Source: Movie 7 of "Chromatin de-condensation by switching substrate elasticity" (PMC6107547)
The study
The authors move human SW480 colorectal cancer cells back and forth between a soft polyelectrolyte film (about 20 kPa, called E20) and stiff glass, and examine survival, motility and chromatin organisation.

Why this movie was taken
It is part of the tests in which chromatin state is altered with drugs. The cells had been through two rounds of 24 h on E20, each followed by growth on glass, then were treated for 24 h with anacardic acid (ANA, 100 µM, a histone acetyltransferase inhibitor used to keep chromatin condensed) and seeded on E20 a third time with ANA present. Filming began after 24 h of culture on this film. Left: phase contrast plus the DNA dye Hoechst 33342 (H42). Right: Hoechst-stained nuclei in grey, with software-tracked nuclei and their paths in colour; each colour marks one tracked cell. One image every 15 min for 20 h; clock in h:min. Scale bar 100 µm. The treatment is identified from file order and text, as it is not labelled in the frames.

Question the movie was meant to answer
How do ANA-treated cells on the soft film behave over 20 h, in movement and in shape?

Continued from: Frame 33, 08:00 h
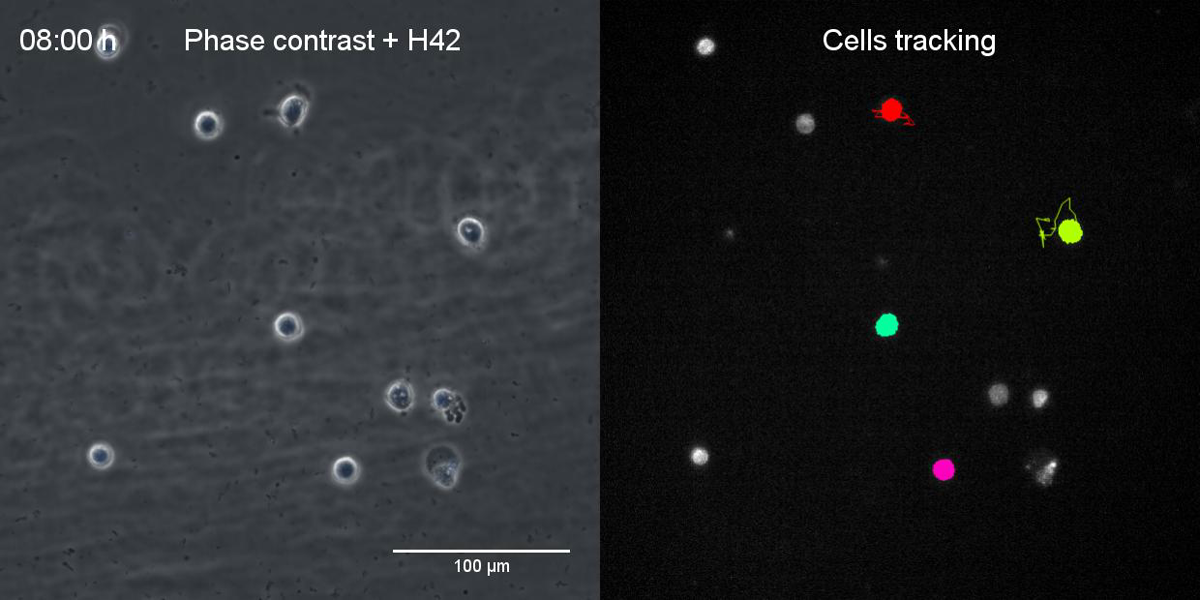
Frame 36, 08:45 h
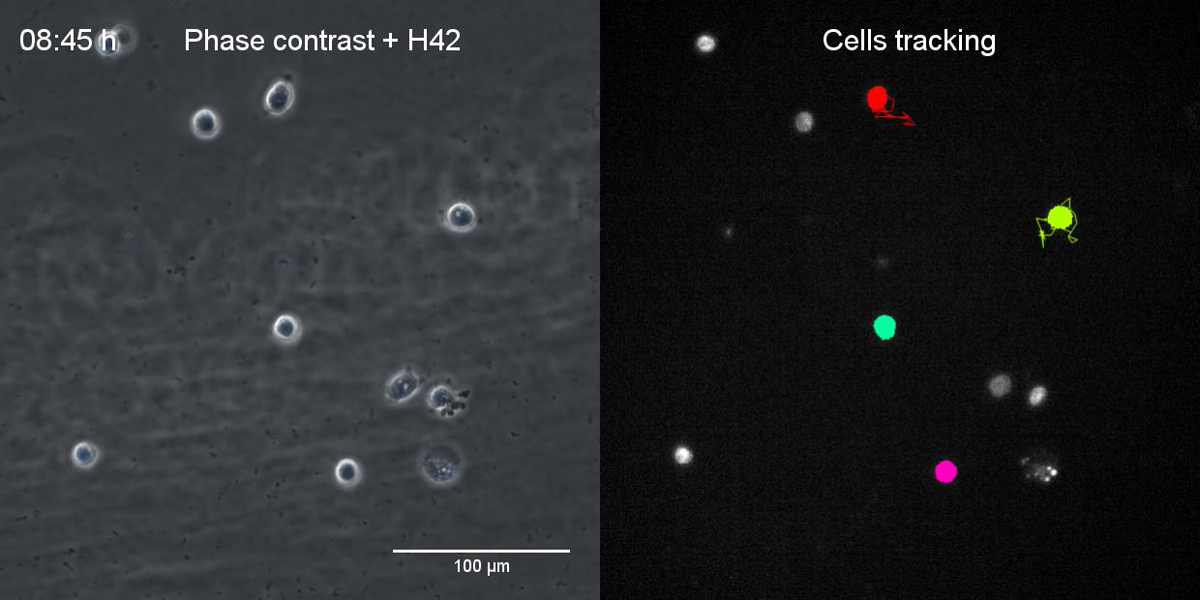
The lower-right cell is now a burst-looking remnant: its sac rounds up by 08:15 and stays pale and halo-free, while its Hoechst fragments sit farther apart. That supports secondary necrosis, with DNA pieces drifting in an emptied body.

The right-hand cell has not followed it. Its dark blebs shift to another side, but its nucleus, bright and now oval, is still whole nearly two hours after the granular blebs appeared, whereas the lower-right nucleus broke up within about half an hour of its bleb cluster. Apoptosis is therefore slower here or not committed.

The farthest upper-left cell pushes out a large bleb again by 08:15, on a different side by 08:30.

Grip remains brief. The uppermost tracked cell withdraws its processes by 08:15 and moves about 10 µm, at first across its old axis, as an oval. The cell beside the still one elongates but gains only about 5 µm. The rightmost tracked cell curves back about 10 µm, and the lower-left cell advances about 13 µm, then slips back slightly. The two still cells stay put.

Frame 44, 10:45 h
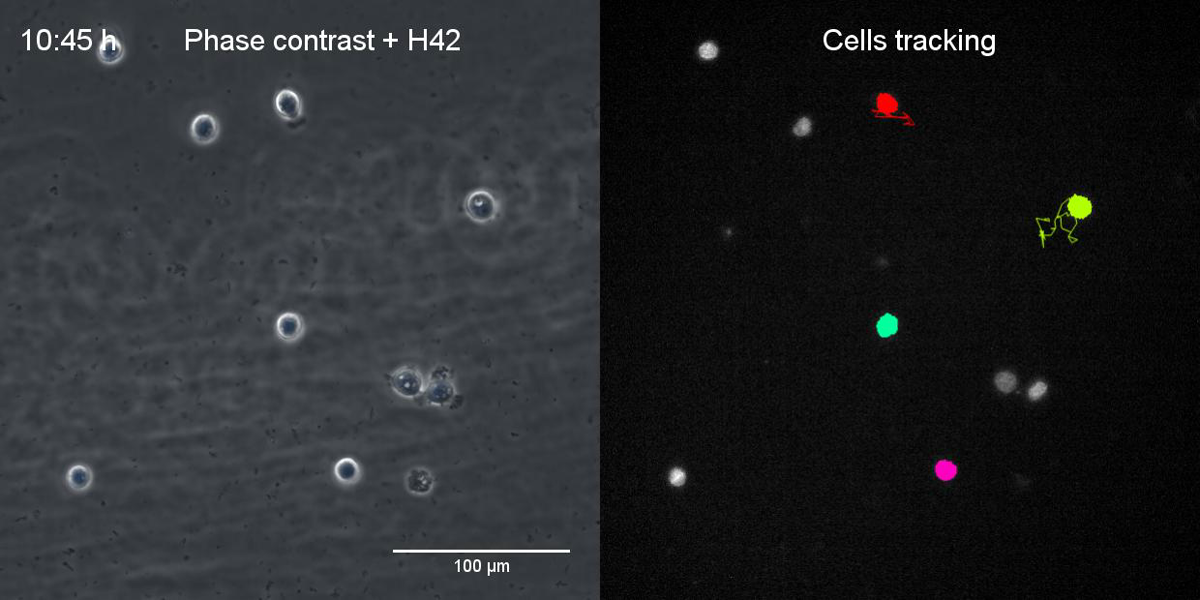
The lower-right cell is reaching the end of its death. Its pale sac collapses to a granular remnant, from roughly 20 to 15 µm, and slides about 15 µm, so it is barely anchored. Its Hoechst fragments cluster by 09:00, dim by 10:00 and almost vanish by 10:30. Nuclease digestion and leakage through a failed membrane probably remove the DNA; fragments leaving focus could contribute, but general bleaching would have dimmed neighbours equally.

The right-hand cell keeps its nucleus whole while its dark blebs spread and then partly recede by 10:45. Four hours of granular blebbing without break-up makes rapid apoptosis less likely, though its recovery is not shown. The cell between it and the middle tracked cell stretches into a spindle by 09:30, rounds up by 10:00 and now touches it.

Motility stays intermittent: the rightmost tracked cell elongates, then rounds up and travels about 10 µm between 10:00 and 10:30. The lower-left cell waits until after 10:00, then shifts about 13 µm. The two still cells hold position.

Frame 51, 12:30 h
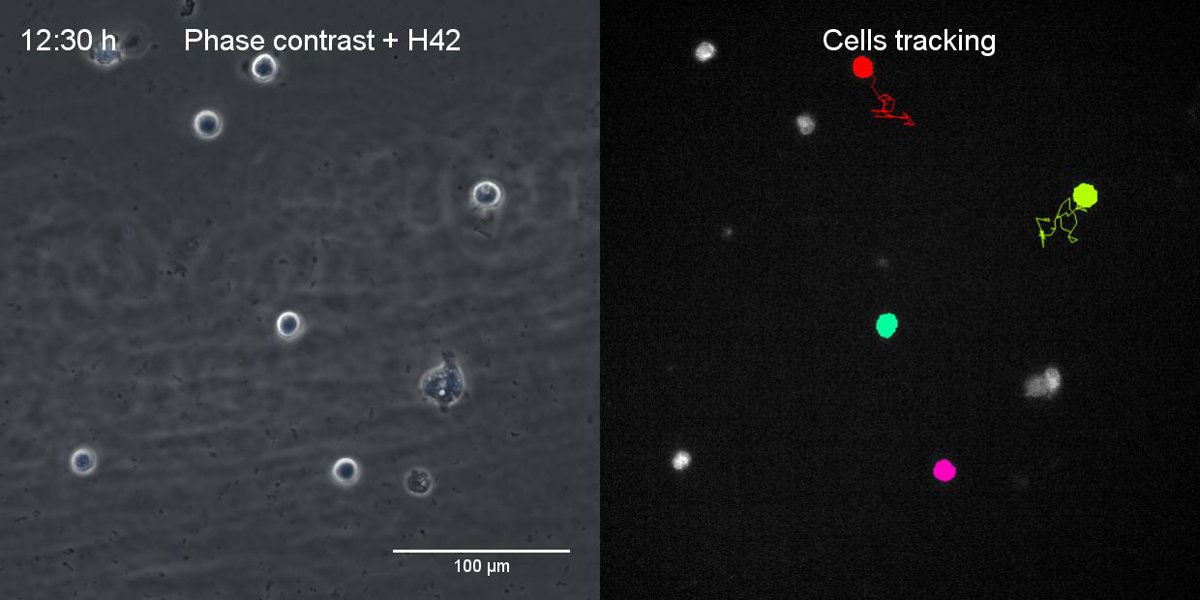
The two neighbouring cells are joining into a compact doublet, the first lasting cell–cell association here. From 11:15 their boundary becomes hard to see, and by 12:00 they share one angular outline with dark blebs at its edge; their nuclei close from about 19 to 9 µm apart and overlap. In other epithelial cells, cadherin junctions and cortical tension pull weakly anchored partners together. That may happen here, but SW480 cells carry truncated APC, and restoring full-length APC is reported to give them functional adhesion junctions (PMC7561197), so their own junctions may be weak. Engulfment of a failing cell, or fusion, could look similar without a membrane marker. The right-hand nucleus remains whole, so rapid apoptosis is still unproven.

The uppermost tracked cell makes its most sustained move, about 24 µm largely in one direction, mostly between 11:15 and 12:00, then stalls. It stays round to slightly oval, so it can travel without visible spreading.

The farthest upper-left cell turns granular by 12:15 and loses much of its halo by 12:30, but its nucleus stays whole; vigorous blebbing, flattening or early death are possible. The two still cells remain in place.

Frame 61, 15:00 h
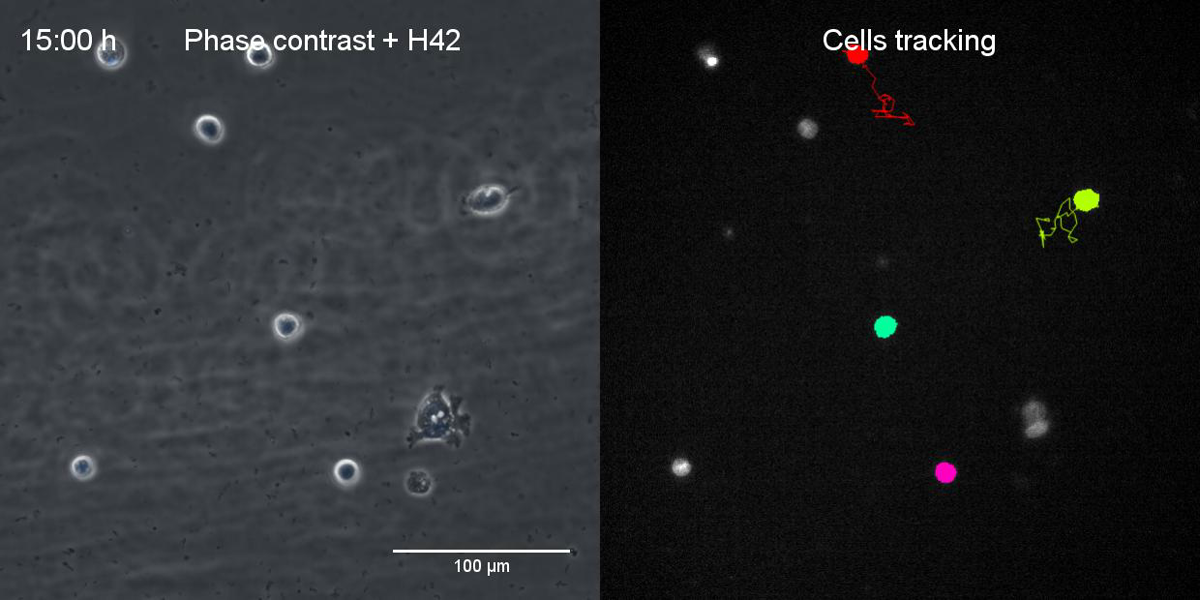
The farthest upper-left cell's nucleus breaks up, so this cell is probably dying by apoptosis. By 12:45 its Hoechst is drawn out into a very bright compact core and a dimmer tail, and from 13:00 to 14:30 a separate faint DNA mass can often be seen inside one of the large blebs on opposite sides of the body. By 15:00 the cell is round and haloed again, but the bright core and dim remainder persist, so the recovered outline is not recovery. Rupture of a squeezed nucleus could scatter DNA similarly, without caspase activity.

The joined pair behaves as one mobile, adherent unit: its nuclei swing from side by side to one above the other by 13:45, and the pair then travels about 11 µm, mostly in one direction. Its ragged, nearly halo-free outline suggests that cells which failed to hold the film singly grip better together. Bright inclusions, perhaps vacuoles or lipid droplets, stand out in its body. Both nuclei remain whole and dim gradually, perhaps flattening or decondensing, which weakens the apoptosis reading for the right-hand cell; fusion or engulfment remains possible.

The rightmost tracked cell loses its halo by 14:30 and stretches to an oval with thin pointed ends by 15:00, barely travelling. The uppermost tracked cell blebs, shifts about 15 µm by 14:15, then slips partly back. The two still cells remain round.

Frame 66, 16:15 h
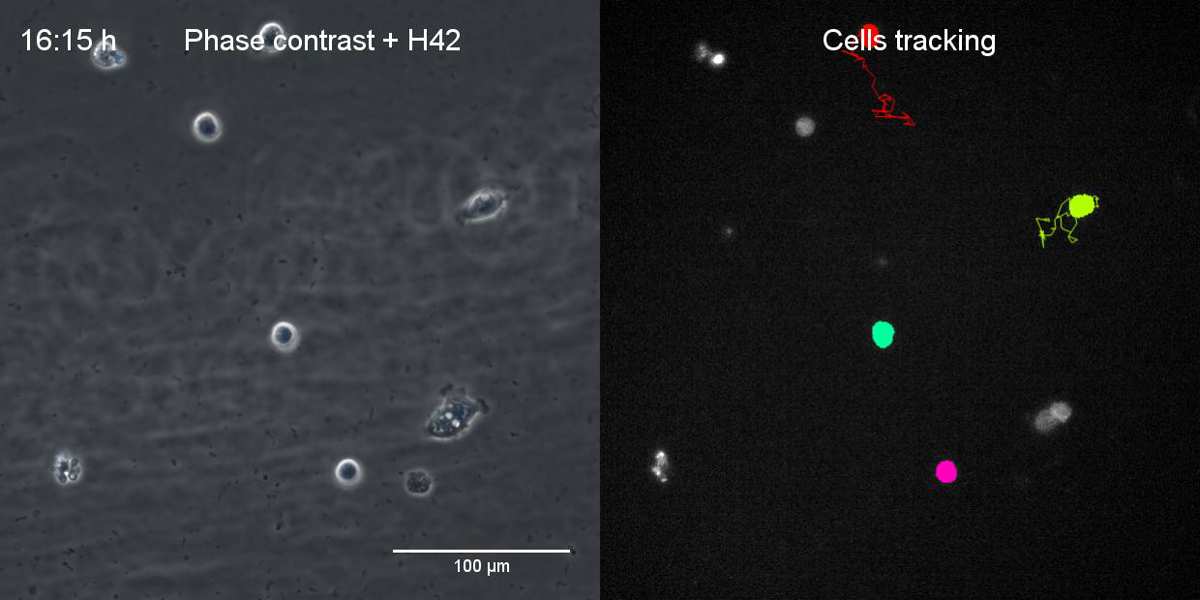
The lower-left cell, one of the more mobile here, now appears to die by apoptosis. It is still round and haloed at 15:15, turns irregular by 15:30, and erupts into granular blebs by 15:45 around a bright, compact nucleus. Hoechst then separates into two lobes by 16:00 and several pieces by 16:15, suggesting chromatin condensation followed by nuclear break-up, as in the lower-right cell. Its roughly 12 µm displacement during blebbing is probably recoil.

The farthest upper-left cell, whose nucleus had already split, also turns granular, and by 16:15 the dim DNA beside its bright core has resolved into smaller pieces, as apoptotic fragmentation would produce. With the lower-right cell, that makes three deaths; none can be attributed to ANA without a control.

The joined pair remains intact: its ragged outline smooths into an elongated body while its two overlapping nuclei reorient, arguing further against rapid apoptosis in the right-hand cell. The rightmost tracked cell lengthens and shortens with little travel, whereas the uppermost moves about 13 µm while round. The middle still cell shifts about 5 µm.

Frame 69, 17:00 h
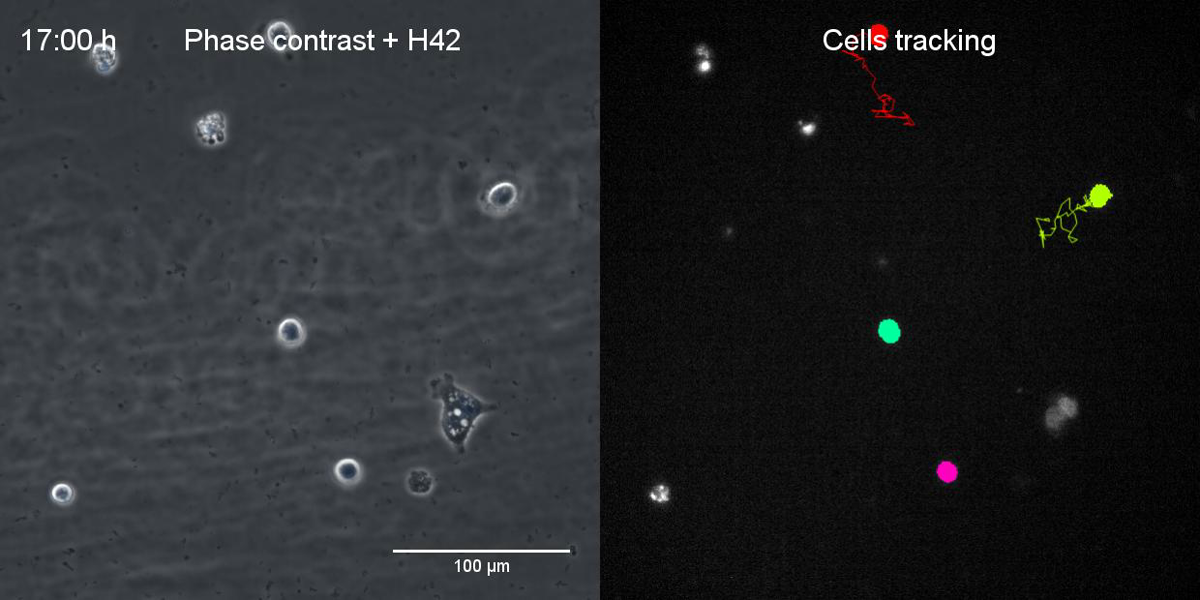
A fourth cell, the round one that had kept to itself near the farthest upper-left cell, now appears to enter apoptosis. It is smooth and haloed at 16:30, ringed by dark blebs around a whole nucleus by 16:45, and granular by 17:00 with Hoechst drawn into a very bright spot with fainter material beside it. Contraction thus becomes visible before chromatin collapse. ANA's role remains untestable without a control.

The dying lower-left cell has become a smooth sphere only about 10–12 µm across, yet it still holds clustered DNA fragments. It has probably drawn in or shed its blebs, so regaining a round, haloed outline does not mean recovery.

By contrast, the joined pair flattens into an angular shape with pointed corners, suggesting stronger adhesion. Its two nuclei stay whole; a faint Hoechst speck nearby lies outside the pair's outline by 17:00, so it is more likely drifting debris than a micronucleus. The rightmost tracked cell stretches by 16:45, then rounds up, having advanced about 12 µm: another grip-and-release cycle.

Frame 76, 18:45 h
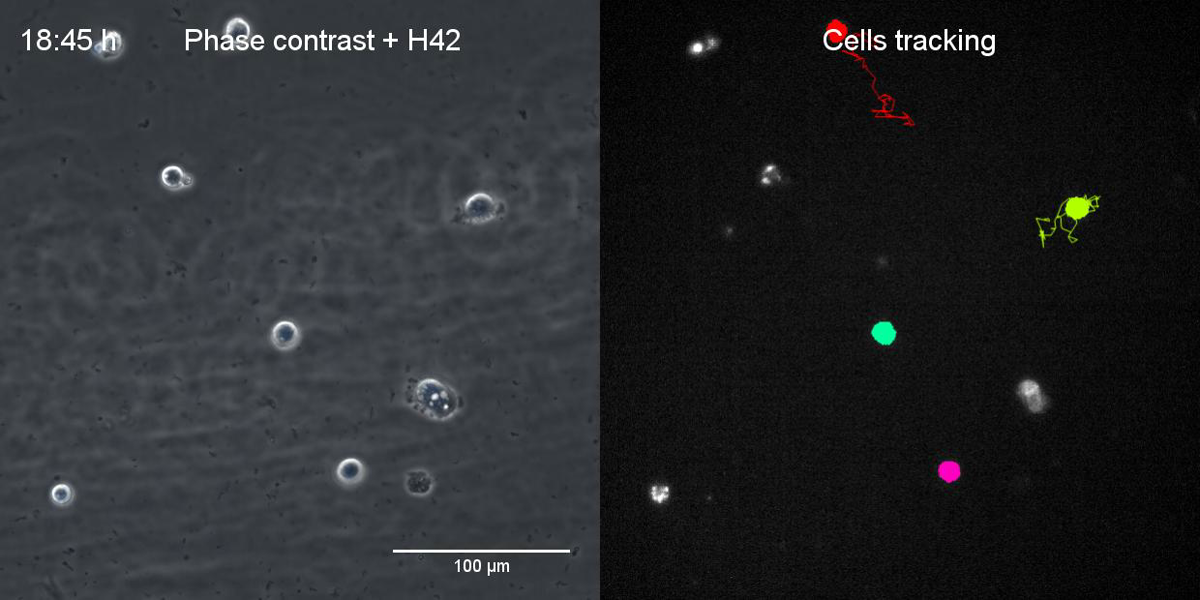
The fourth dying cell completes nuclear break-up and packages its DNA into what look like membrane-bound bodies, strengthening the apoptosis reading. Its Hoechst separates into several pieces by 17:15. The granular blebs give way to two smooth, haloed lobes by 18:00, both containing fragments. This could be mistaken for division, but the DNA broke up first, and the lobes turn, then draw together into one larger body with a small satellite by 18:45. The remains shift about 35 µm, probably drifting after losing anchorage.

The joined pair also loses its grip: its angular body shortens into a ragged oval, partly regaining its halo and moving about 15–20 µm, so its stronger adhesion was temporary. Its nuclei overlap more and brighten, which rounding and stacking could explain without chromatin condensation.

The uppermost tracked cell stretches by 17:15, then rounds and jumps about 17 µm between 17:30 and 18:00, another likely release. The rightmost slips back about 14 µm and is blebbing by 18:45, its nucleus hidden by the tracking mark. The two still cells remain round.

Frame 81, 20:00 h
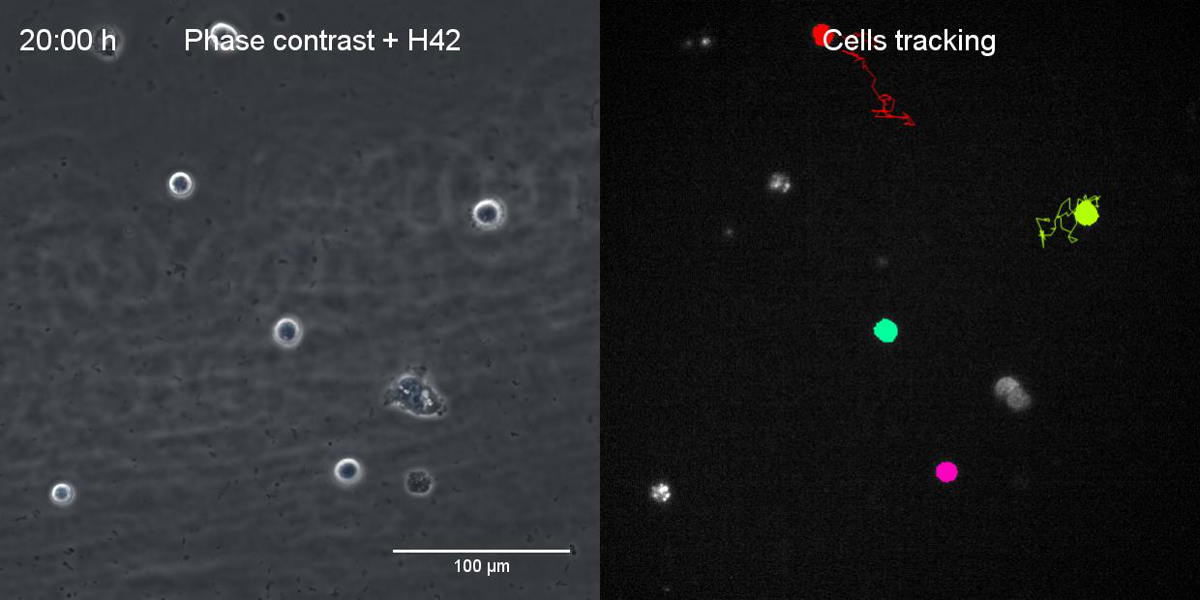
The joined pair is regaining its grip on the film. Its ragged oval flattens into a halo-poor, pointed shape by 19:45, while its nuclei become easier to tell apart, both whole and dimmer. This supports stacking, not chromatin condensation, as the cause of their earlier brightening. Engulfment of a dying cell now looks unlikely, though fusion cannot be excluded.

The farthest upper-left cell goes the other way. Between 19:30 and 19:45 its Hoechst fades sharply and its body turns pale, probably membrane failure and DNA loss in secondary necrosis, as in the lower-right cell. The fourth dying cell absorbs or loses its satellite by 19:00, leaving a smooth sphere of DNA fragments.

The rightmost tracked cell resorbs its blebs by 19:15, so its blebbing was reversible; the two still cells stay round. After 20 h, four of ten cells appear dead, none has visibly divided, and survivors move mostly by intermittent grip and release. ANA's contribution still needs a control.

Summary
These SW480 cells have contractile cortices but little lasting grip on the film. All ten start round and single (00:00). Contractile pressure probably drives the large reversible blebs from about 01:30, and poorly anchored bodies often recoil from them. Adhesion does form, but lasts a few hours at most in single cells: the uppermost tracked cell stretches to nearly 50 µm by 04:15, then snaps back to a sphere by 07:00.

Two neighbours join between 11:15 and 12:30. This pair repeatedly flattens and loosens, and still has two whole nuclei at 20:00.

Four cells appear to die by apoptosis. The lower-right one blebs at 05:45, fragments its nucleus, swells by 08:00 and almost loses Hoechst by 10:30, probably through secondary necrosis. The farthest upper-left cell's nucleus splits from 12:45, with DNA entering a bleb by 13:00, and its Hoechst fades sharply by 19:45. The lower-left cell blebs from about 15:45 and its nucleus breaks up by 16:15; the round cell near the upper-left one follows from 16:45. No cell visibly divides. Four single cells and the joined pair remain, mostly weakly spread.

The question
The movie answers this clearly as description, but not as to cause. Most single cells stay round, bleb or spread only for a time (00:00, 04:15, 07:00); the pair spreads more (15:00, 20:00). Movement is very uneven: over 20 h the uppermost tracked cell ends roughly 55 µm from its start, the rightmost about 25 µm, and the two still cells only about 2 µm. An untracked cell, the lower-left one, travels over 80 µm by 15:00, then dies. All four tracked cells stay single and seemingly alive, so their paths omit every death and the pair. Another movie of the study (Movie 6) holds several times more cells, some with much longer paths, but its condition is unlabelled here, so it is not a control. Untreated mitotic SW480 cells newly seeded on a 20 kPa film also often lyse (PMC3805547), while anacardic acid induces apoptosis in PTEN-deficient colorectal cancer cells but not in PTEN-positive ones (PMC7211175). Without a matched untreated control or a chromatin readout, neither shape, movement nor death can be assigned to ANA.

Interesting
1. The two joined cells hold the film better than most single ones, perhaps because contact stabilises adhesion. Cadherin is one candidate, although SW480 cells, with truncated APC, may form weak junctions (PMC7561197). Pairing is fairly certain, its mechanism is not, and one pair may be chance. Membrane dyes in two labels would test for fusion; blocking E-cadherin would test contact-dependent spreading.

2. The right-hand cell's nucleus squeezes into a dumbbell (05:15) and passes almost wholly into the bleb by 06:00: about nine-tenths of its Hoechst lies beyond the neck, with the total conserved. The bleb becomes the new body, and the nucleus apparently survives in the pair. Its chromatin and lamina can thus deform strongly under ANA. I am confident of the passage, less so of its cause. Lamin and histone reporters with DNA-damage staining, plus or minus ANA and blebbistatin, would test stiffness, injury and the role of contraction.

3. Large blebs do not predict death: the right-hand and rightmost tracked cells bleb and recover, whereas the fourth dying cell looks smooth fifteen minutes before blebbing, and a round outline can return after the nucleus has broken up (upper-left cell, 15:00; lower-left cell, 17:00). Blebbing may have two sources, weak adhesion and caspase activity. I am moderately sure; live caspase and membrane-integrity reporters, with a caspase inhibitor, could separate them.

